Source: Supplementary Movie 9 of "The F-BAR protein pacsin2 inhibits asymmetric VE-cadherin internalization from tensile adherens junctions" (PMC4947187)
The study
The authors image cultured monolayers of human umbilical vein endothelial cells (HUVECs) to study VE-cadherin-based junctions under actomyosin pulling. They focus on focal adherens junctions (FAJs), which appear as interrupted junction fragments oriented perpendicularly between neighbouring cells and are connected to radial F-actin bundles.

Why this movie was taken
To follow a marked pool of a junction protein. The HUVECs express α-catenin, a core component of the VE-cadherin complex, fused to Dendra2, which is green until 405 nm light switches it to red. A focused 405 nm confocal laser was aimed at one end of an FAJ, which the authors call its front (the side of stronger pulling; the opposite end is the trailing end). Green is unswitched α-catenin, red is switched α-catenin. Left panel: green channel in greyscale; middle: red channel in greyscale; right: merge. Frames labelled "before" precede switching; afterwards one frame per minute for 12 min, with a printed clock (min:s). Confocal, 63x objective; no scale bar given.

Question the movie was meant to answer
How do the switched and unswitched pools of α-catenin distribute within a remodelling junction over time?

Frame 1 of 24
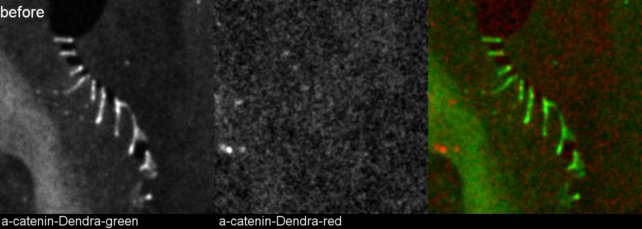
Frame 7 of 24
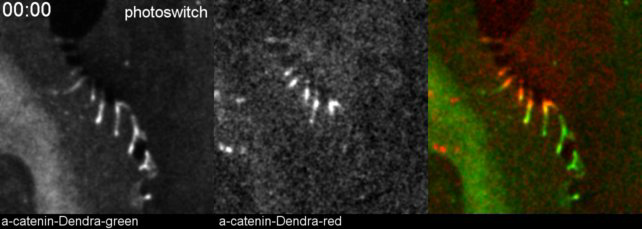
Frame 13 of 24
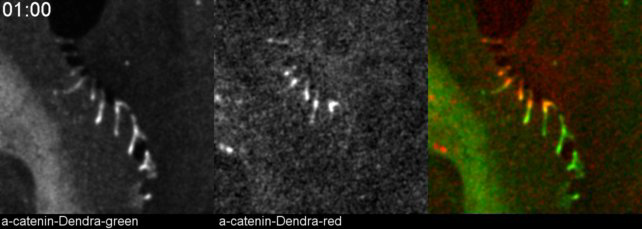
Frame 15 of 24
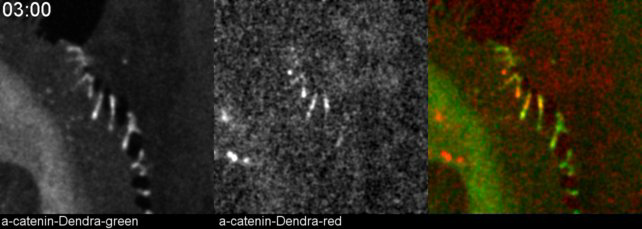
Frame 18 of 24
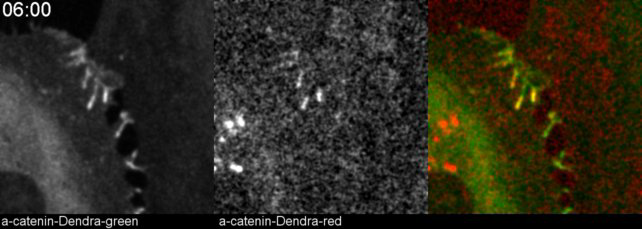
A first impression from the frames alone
The first labelled minute may be shorter than a minute, so early retention of α-catenin may be overstated. Between the frames printed 00:00 and 01:00 the FAJs, hook-shaped link, gaps, diffuse depleted strip and vesicle-like spots barely change. By 02:00 the hook has gone, spaces have narrowed and the FAJs have shifted. The switched channel is also smoother in frames 1, 7 and 13 and visibly noisier from frame 14. Inference: the first images may belong to a separate switching acquisition, with 01:00 taken soon after 00:00. That would also explain why a narrow diffuse strip persisted without needing a slow membrane-bound pool. A real pause before remodelling remains possible. This weakens the earlier notes' reading that retention for a full minute was shown.

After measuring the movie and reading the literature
The movie's first minute probably lasted only seconds
In this one movie of a tagged cell-junction protein, the pictures stamped 00:00 and 01:00 were very probably taken only seconds apart, so the protein's apparent lack of movement in the first minute looks like a labelling problem and not biology.

The movie follows alpha-catenin switched from green to red at the front of focal adherens junctions (FAJs) pulled between two endothelial cells. No raw timestamps are available, so what follows is inference from one movie and one interval.

The first reader noticed that almost nothing changes between the frames stamped 00:00 and 01:00. That is seen. The two are independent exposures, yet unswitched junctions correlate at 0.98, against 0.43-0.68 in 11 of 11 later one-minute steps. Five of five landmarks, one of them in the neighbouring cell, move at most 0.11 of their usual step; later steps are all above half of it (30 of 30). Vesicles stay still, then jump. The step from "before" to 00:00 is nearly as still.

Movement could have paused, so exchange is a second clock. Green alpha-catenin recovered 12 +/- 2.5% in seven switched patches. The paper's curves reach about 35-60% at a minute. In Movie 10 the two bleached sites pass 15% in the first 1.6 s and reach 68% and 41% at 60 s. Both clocks favour seconds over a minute.

Some measurements pull the other way. In Movie 11, 5 of 64 one-minute pairs are nearly still after noise subtraction; none are in Movies 5 and 7. One of seven patches recovered 26%. The diffuse depleted strip is still incompletely refilled at 02:00, so the first reader's further step, that no slow pool is needed, is not secured. The noise argument also fails as evidence: red noise steps at 02:00 and again at 06:00, while green does not.

The simplest account, untested, is a short switching run with the Leica FRAP module joined to a one-minute series and numbered as if uniform. I put a first interval well under a minute at 90%, and this particular cause at 70%. A real pause remains possible.

Consequences are modest. 00:00-01:00 should not be cited as a minute of retention, and if the account is right, later stamps in this movie run a little under a minute ahead of time since switching. The order of events, front first and trailing end later, is untouched. Fig 6a's graph starts at 1 min; whether its five experiments share the problem is unknown. Neither the text, Fig 6 nor the supplement mentions it, and I found no published comment. This is a likely labelling artefact, worth a caution and no more.

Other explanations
Real pause of remodelling, with or without light-induced arrest (about 0.09): for it, quiet minutes exist in 1 of 3 control movies (5 of 64 pairs). Against it, landmarks in both cells and outside the switched area stop together (5 of 5), and a pause should not cut exchange to 12%. Not formally excluded.
Duplicated frame: rejected; noise is independent and pixels differ.
Stage-drift correction hiding motion: rejected; objects that later move in opposite directions are all still.
Ordinary slow stretch of this movie: rejected within the movie, 0 of 11 later steps come near.
Changed detector settings at 02:00: undecided; red noise steps twice, green does not, skewness shows no clear change, so display scaling is equally possible.

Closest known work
Nearest: PMC4947187 (source, passages and Fig 6 opened). Same data and the FRAP curves used as clock; it states a uniform one-minute interval. Left as new: only the timing caveat for one interval of one movie.
PMC8110786 (opened by word search): follow-up on PACSIN2, no match for Dendra, photoswitch, photoconver or FRAP.
PMC13686540 (passages opened): says missing timestamps limit reuse of published image data; same general problem, other data.
No comment on this movie's clock found in title and abstract searches.

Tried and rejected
Earlier draft said 4 of 4 control movies lacked a frozen first interval; only 3 were suitable and this is corrected. Earlier Movie 10 times included repeated still frames (frames 7-16 all copies); redone in a check. Red loss of 22% was partly mask selection. Gap-area measure was distorted by the depletion strip and dropped. Red noise was not used as evidence. Raw correlation at 60 s in Movie 10 is 0.84-0.86 and in the 30 s movies averages 0.74-0.85, so slow cells can look similar over a minute; the within-movie comparison carries the weight. Checks stopped on code errors.

